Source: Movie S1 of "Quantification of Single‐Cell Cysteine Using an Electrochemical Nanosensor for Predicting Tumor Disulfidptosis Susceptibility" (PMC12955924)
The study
The authors build a carbon fiber nanoelectrode coated with platinum nanoparticles and poly(p-coumaric acid), and use it to measure cysteine inside single living cultured tumor cells, in work on a form of cell death called disulfidptosis.

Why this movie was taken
It shows the insertion procedure. It is cited where electrodes are placed in the cytoplasm of A549 (human lung cancer) and 786-O (human kidney cancer) cells; which line is filmed, and any treatment, is not stated. It is a screen recording. The background is a transmitted-light view from an inverted microscope (40x objective in the methods), without fluorescent markers; an added label marks the nanosensor, which is moved by a micromanipulator. The window at left is the electrochemical analyzer software, plotting current (units of 1e-10 A) against time (0 to 50 s), with a numerical readout below. The methods give a constant potential of 0.65 V, at which the electrode oxidizes cysteine, with cells in phosphate buffer. Recording is not yet running in the first frame; the readout is 16.5 s in the last. No scale bar.

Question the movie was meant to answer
Can the nanosensor tip be placed inside a single cell, and what do the cell and the current readout do during the procedure?

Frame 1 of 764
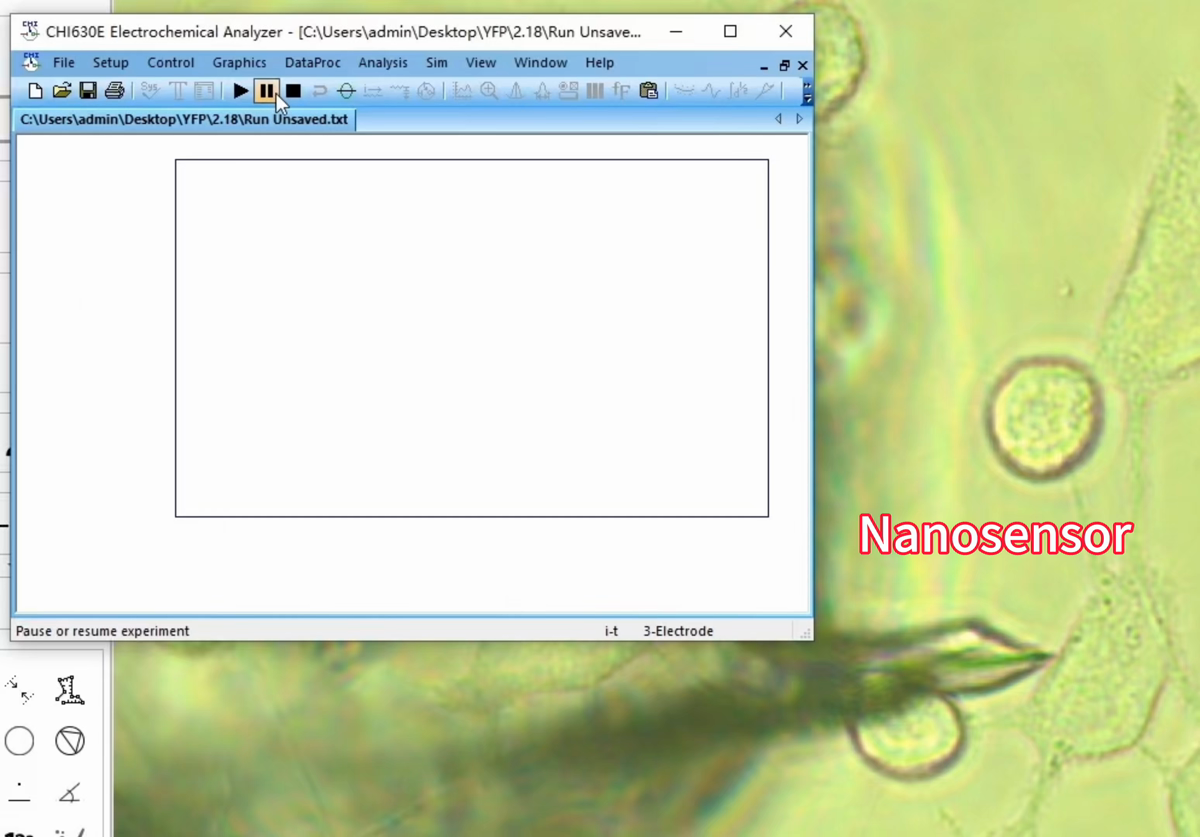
The cells are cultured human tumor cells, and the target is the cytosolic cysteine pool of one of them. From other work, such cells import cystine through the transporter SLC7A11 and reduce it to cysteine using NADPH, feeding glutathione and protein synthesis. When SLC7A11 is high and glucose is scarce, NADPH runs down, disulfides build up and actin-cytoskeletal proteins become cross-linked, which is disulfidptosis. To sample this pool, the nanosensor must cross the plasma membrane, which would ideally close around the shaft; thiols reaching its surface would then be oxidized and give up electrons as current.

The probable target is still adherent and intact: it is flat and angular, with granular cytoplasm and thin processes reaching toward its neighbours, as expected of a cell whose focal adhesions and actin hold it under tension. Nearby round, sharply outlined cells have little substrate contact; they may be loosely attached, dividing or detaching, and this view cannot say which.

The tapered tip meets the target's margin in projection, but whether it touches the membrane or hovers above it is unclear. The margin is not visibly dented, and there is no blebbing or swelling. The plot is empty, so nothing yet reports on cysteine.

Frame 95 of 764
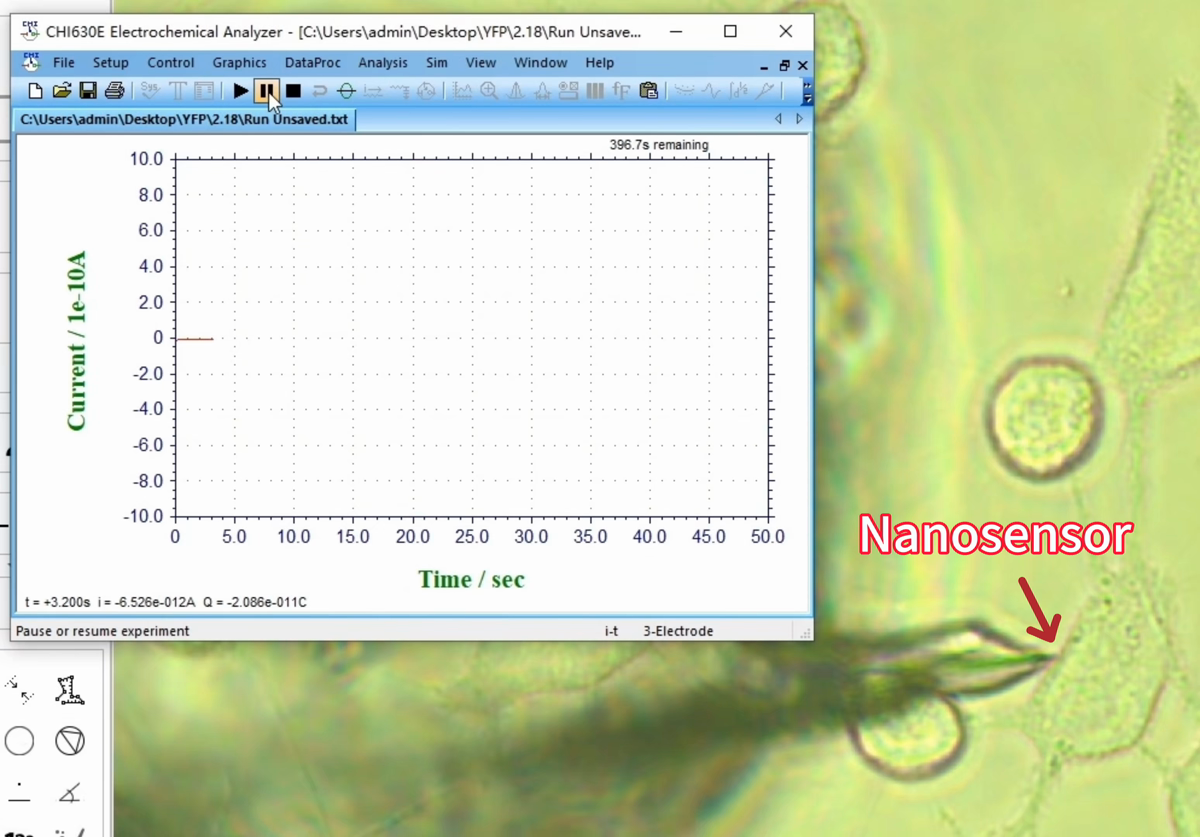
The target cell shows no visible response over the first 3.2 s of recording. It keeps its angular outline, granular cytoplasm and processes, without blebbing, swelling or retraction, so its actin and adhesions still hold it spread and there is no sign of gross membrane rupture. The tip remains at its margin without a clear advance, so entry is not demonstrated.

The nanosensor current falls in magnitude from about 10 pA at 0.2 s to 5.4 pA at 1.4 s, then drifts to 6.5 pA, essentially flat on the plot. The early fall is probably the electrode surface charging when the potential is applied, plus local depletion of anything oxidizable. The small later drift could be baseline and is not evidence of cytosolic cysteine. The negative sign does not exclude oxidation, because some analyzers plot oxidation as negative. This stretch is best treated as a provisional baseline, probably extracellular, against which a step at membrane entry could be judged.

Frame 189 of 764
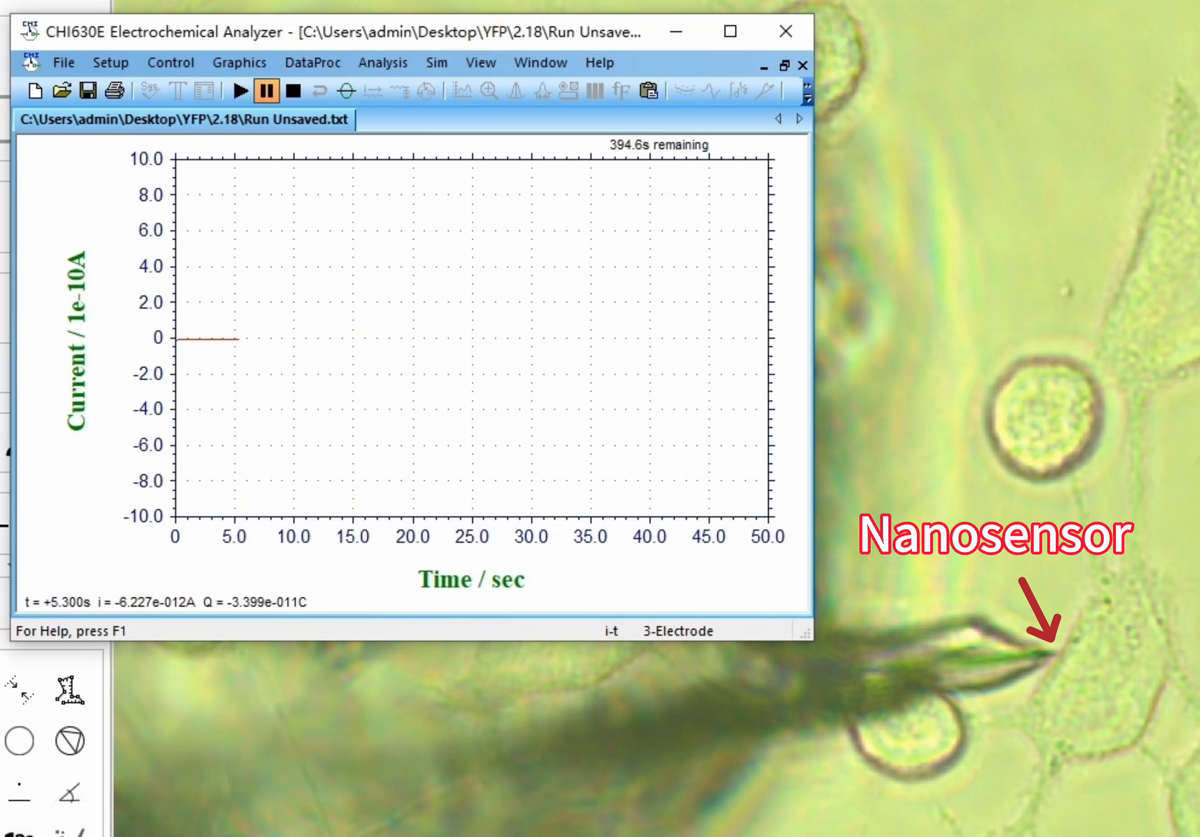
The target cell still shows no response, and the nanosensor is probably still sampling the buffer or the cell's outer surface. The cell keeps its spread outline, granular cytoplasm and processes. The tip does not advance into it, but drifts slowly along the margin by about 3% of a neighbouring round cell's diameter. The margin is not dragged with it, so the tip is probably not stuck to the membrane, and there is no visible sign that membrane or cortex has been breached.

The current holds between about 6.2 and 6.5 pA in magnitude up to 5.3 s, which supports reading the earlier small drift as baseline. A steady current would fit surface charging having mostly decayed, leaving background reactions and perhaps traces of oxidizable molecules. It shows no step that would suggest access to cytosolic thiols.

The readout then freezes at 5.3 s with pause engaged, so the later flat trace is not continued measurement. If the tip enters during the pause, the crossing itself will go unrecorded, and a jump on resumption could mix cysteine oxidation with renewed charging if the potential was interrupted.

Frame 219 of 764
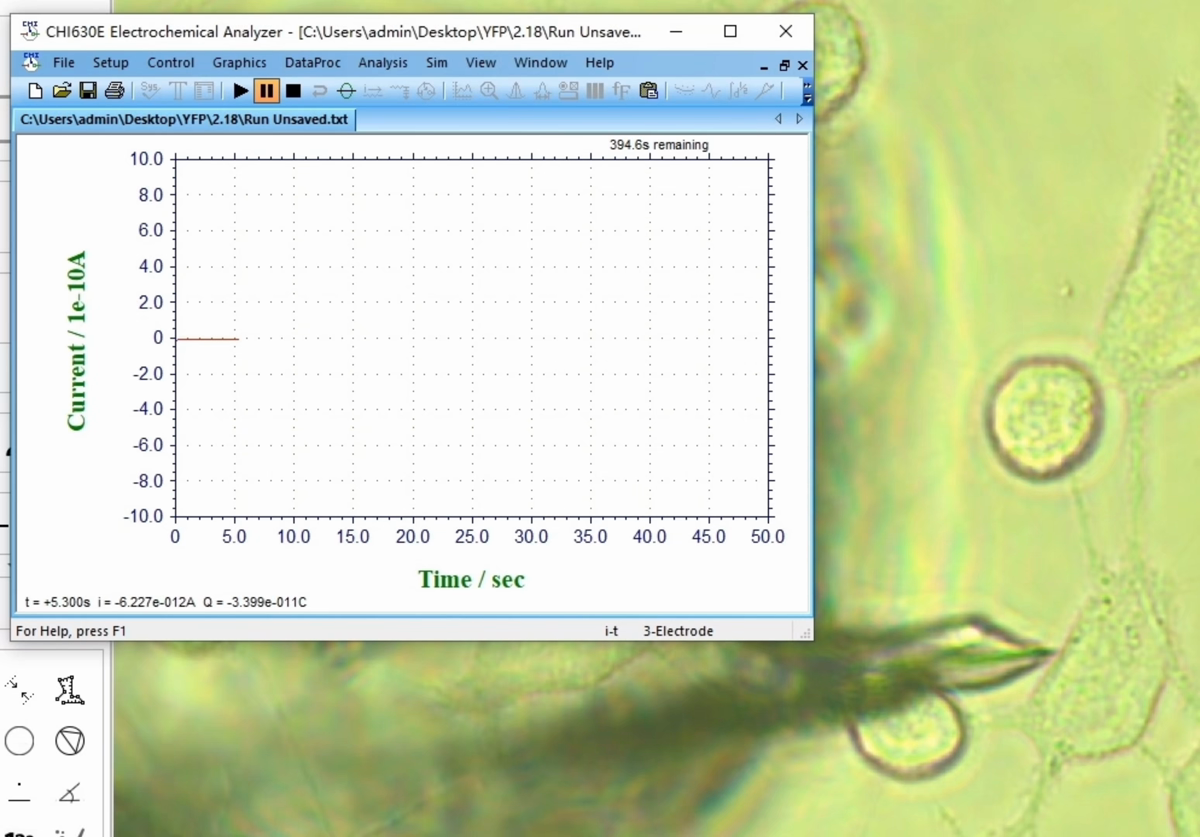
The target cell did not visibly change. With the label gone, its margin beside the nanosensor can be seen clearly: the edge runs nearly straight past the tip, with no dimple, bleb or local retraction. A cell pushed by a tip would be expected to indent first, because its membrane and the actin cortex beneath it resist puncture, so the straight edge suggests the tip is applying little sideways force. Pressure from above could still be missed in this view. The cell's tapered upper end and the fine strands running from it toward its neighbours are also intact, consistent with adhesions and tension being undisturbed.

The nanosensor adds no information about cysteine here, because the recording stays paused at 5.3 s and 6.2 pA. The unchanged current therefore cannot be read as a stable thiol level, and the tip most likely remains outside the cell.

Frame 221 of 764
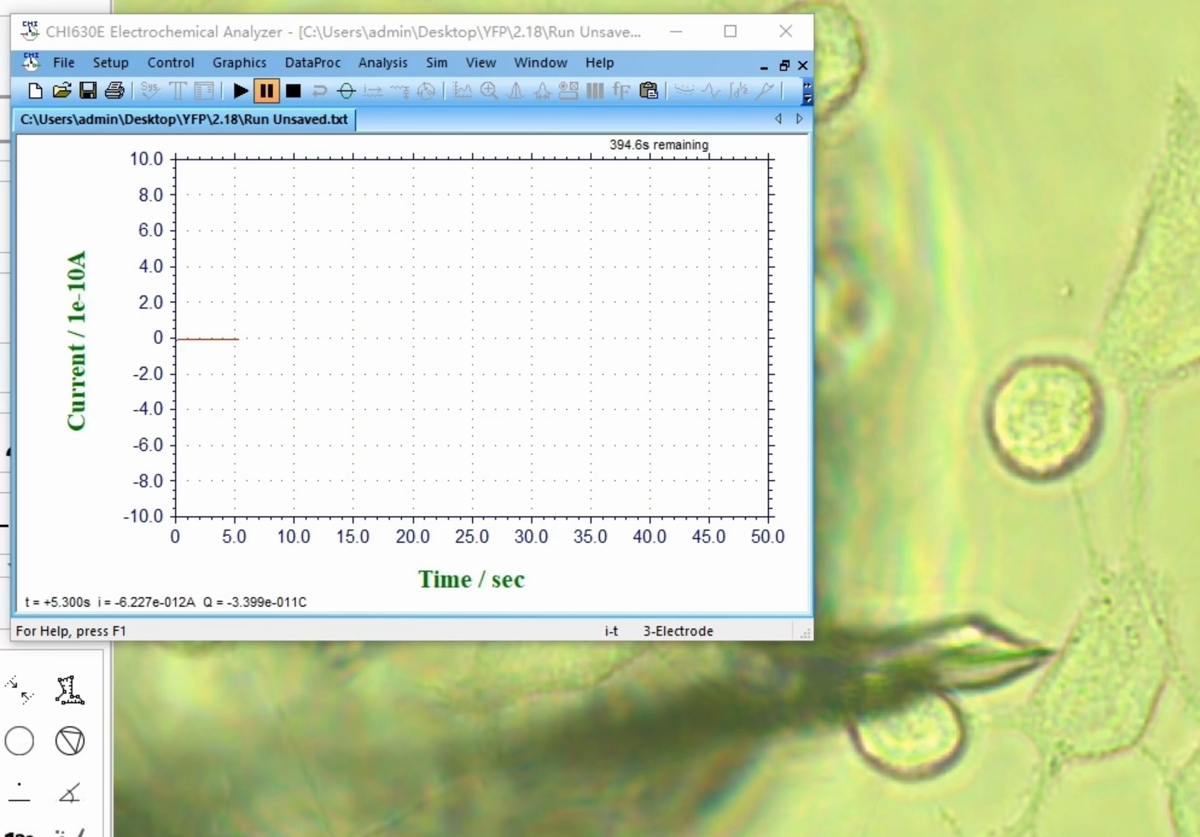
The target cell did not visibly change over these two frames. Its margin still runs straight past the nanosensor tip, and its cytoplasm and processes look the same, so there is still no sign that the membrane has been indented or crossed. So short an interval can rule out only an abrupt response, such as collapse of the cell or a sudden recoil of its processes. It says little about slower ones, such as swelling or loss of adhesion, which in other cells usually develop over seconds to minutes.

The nanosensor recording is still paused at 5.3 s and 6.2 pA, so it reports nothing new about cysteine. The analyzer window has only lost focus, probably because the operator has turned to another program, perhaps in preparation for moving the tip.

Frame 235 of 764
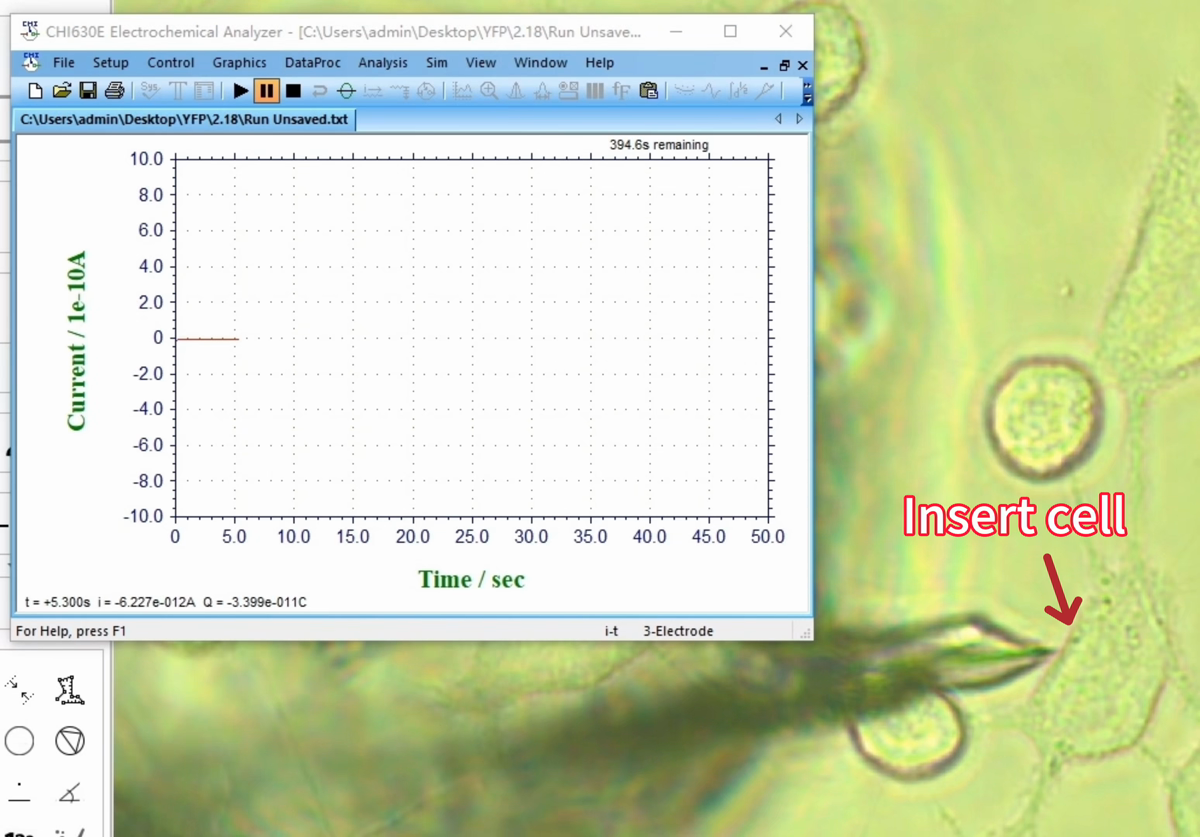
The target cell did not visibly change, so the authors' new "Insert cell" label appears before any sign of penetration. Its arrow points to the cell's margin beside the tip, which confirms that this spread cell, called the probable target earlier, is the one to be sampled. The label alone does not show whether entry is about to begin or has already happened. The tip still ends at the same straight margin, and the cell's outline, granular cytoplasm and processes are intact.

An approach from the side would meet the cell where adherent cells are usually thin, so a small change in tip height could decide whether it enters the cytoplasm or slides over the membrane. Movement of the tip past the margin, with the membrane denting and then relaxing around it, would be better evidence of entry. The nanosensor remains paused at 5.3 s, so it cannot yet report contact with cytosolic cysteine.

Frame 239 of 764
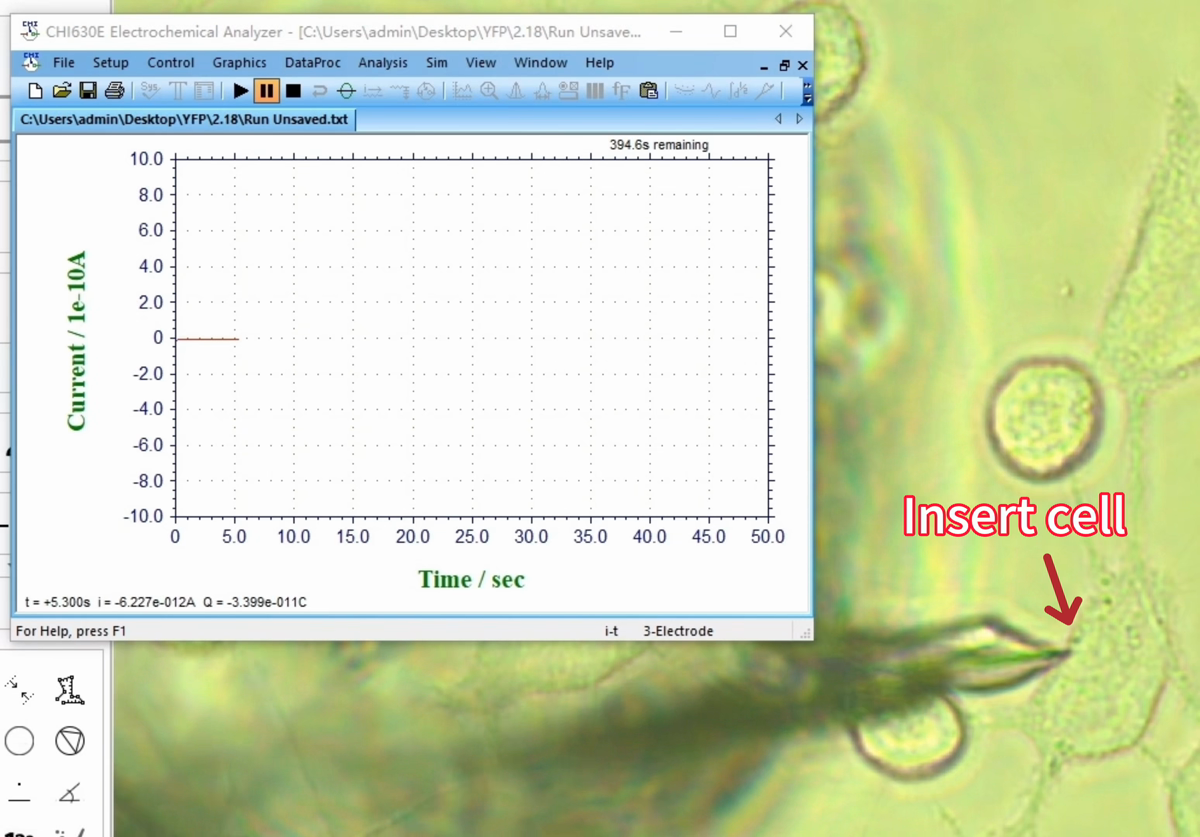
The nanosensor is now being pushed into or over the target cell, the first clear advance in the movie. Its tip moves forward by about a tenth of a neighbouring round cell's diameter and now overlaps the margin where it previously stopped. The cell barely reacts: its far edge, granular cytoplasm and processes stay in place, so adhesions and cortical tension are holding it against whatever force the tip applies.

Three explanations remain. A sharp tip may have pierced the membrane with little force, it may be pressing a small pocket of membrane and actin cortex inward before puncture, or it may be sliding over the thin cell edge. No broad dent or recoil is visible, which argues against strong blunt pushing but does not prove entry. The round cell beside the shaft is not dragged along, so it is probably not firmly attached to the shaft.

The recording is still paused, so any contact with cytosolic thiols at this moment goes unmeasured.

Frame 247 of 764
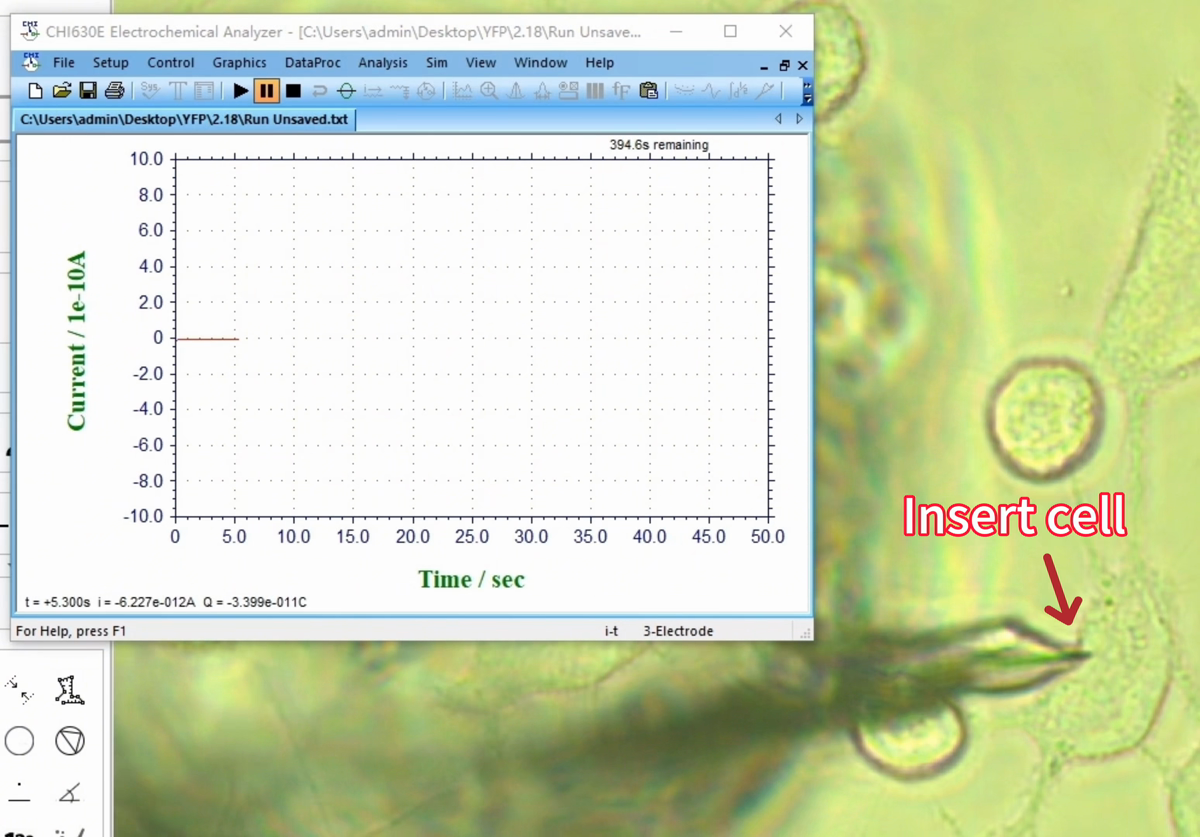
The nanosensor now visibly deforms the target cell as it is driven further across the margin. The tip moves forward by roughly another sixth of the neighbouring round cell's diameter in about 0.3 s. The margin just beside the shaft is carried inward by over a third of that distance, so the formerly straight edge bends into a shallow dent. Granules ahead of the tip shift the same way, and the far edge bulges outward by about 4% of the round cell's diameter. The edge of a neighbouring cell stays put, so this is the cell yielding, not a moving field.

Force is therefore passing through the whole cell, as expected if an actin cortex and cytoplasm that resist compression are pushed as a connected body. That makes frictionless sliding over the thin edge less likely, though a tip pressing from above could also drag the cell. The tip outruns the margin, so it may have pierced a membrane that grips the shaft, or it may be making a narrow, unpunctured dimple.

In force measurements on other cells, a tip indents the cell first and puncture shows as a sudden force drop (PMC9961200). No abrupt recoil that might mark such a drop is visible here. Adhesions still anchor the cell, there is no blebbing or retraction, and recording remains paused at 5.3 s, so cytosolic cysteine is untested.

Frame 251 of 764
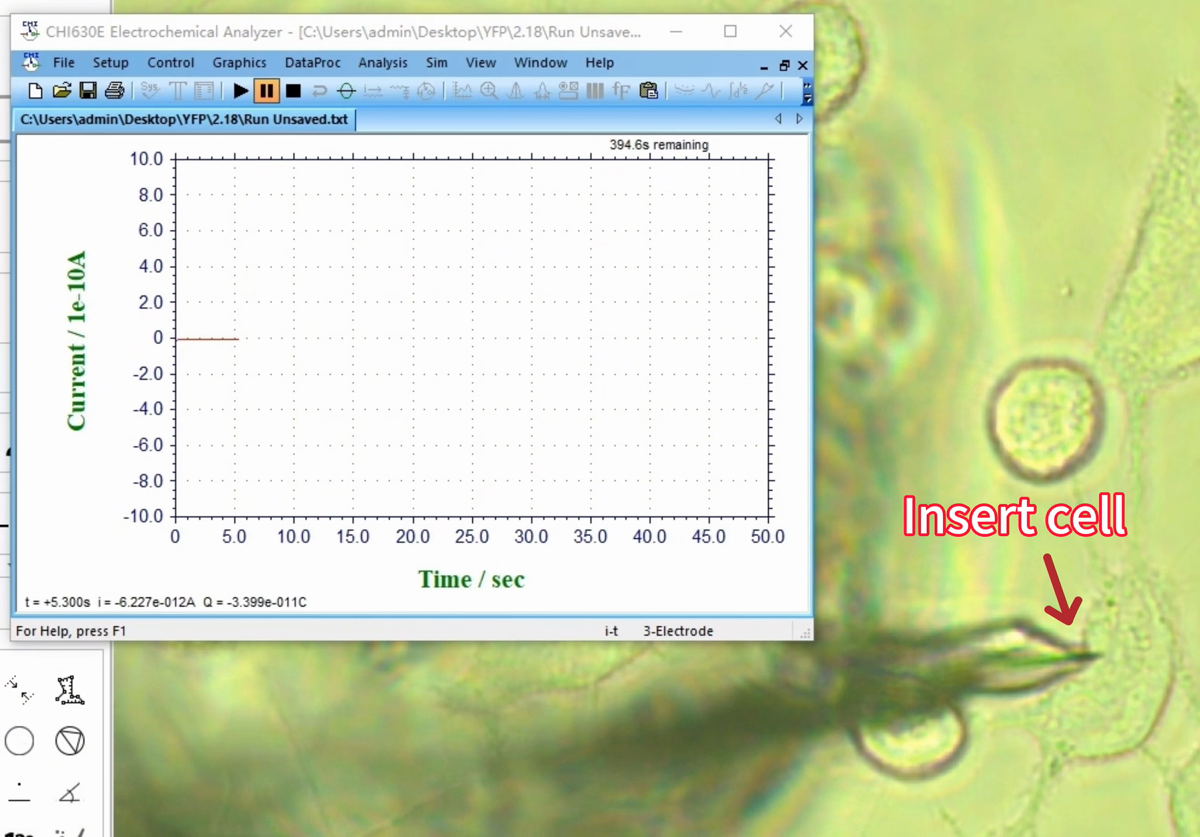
The target cell yields further as the nanosensor completes its advance by about another twelfth of the round neighbour's diameter. Since the push began, the tip has crossed about 40% of the cell's original width at this level, but the margin has been carried in behind it, so only about a fifth of the present width lies between the dented margin and the tip. The far edge now bulges outward by about 8% of the round cell's diameter, and granules ahead of the tip have shifted by a similar amount.

The granular cluster at the cell's lower corner has moved only about 1%, so adhesions there probably hold while the body between them is pushed across. This pattern fits membrane and cortex gripping the shaft, with or without puncture. It fits an easy slide over the cell poorly, although pressure from above remains possible.

The broader part of the probe behind the fine tip is now close to the margin and may add to the push. If it entered, it would need a wider opening that is probably harder to seal, but no blebbing or rupture is visible. With the recording still paused at 5.3 s, the current cannot confirm access to cytosolic cysteine.

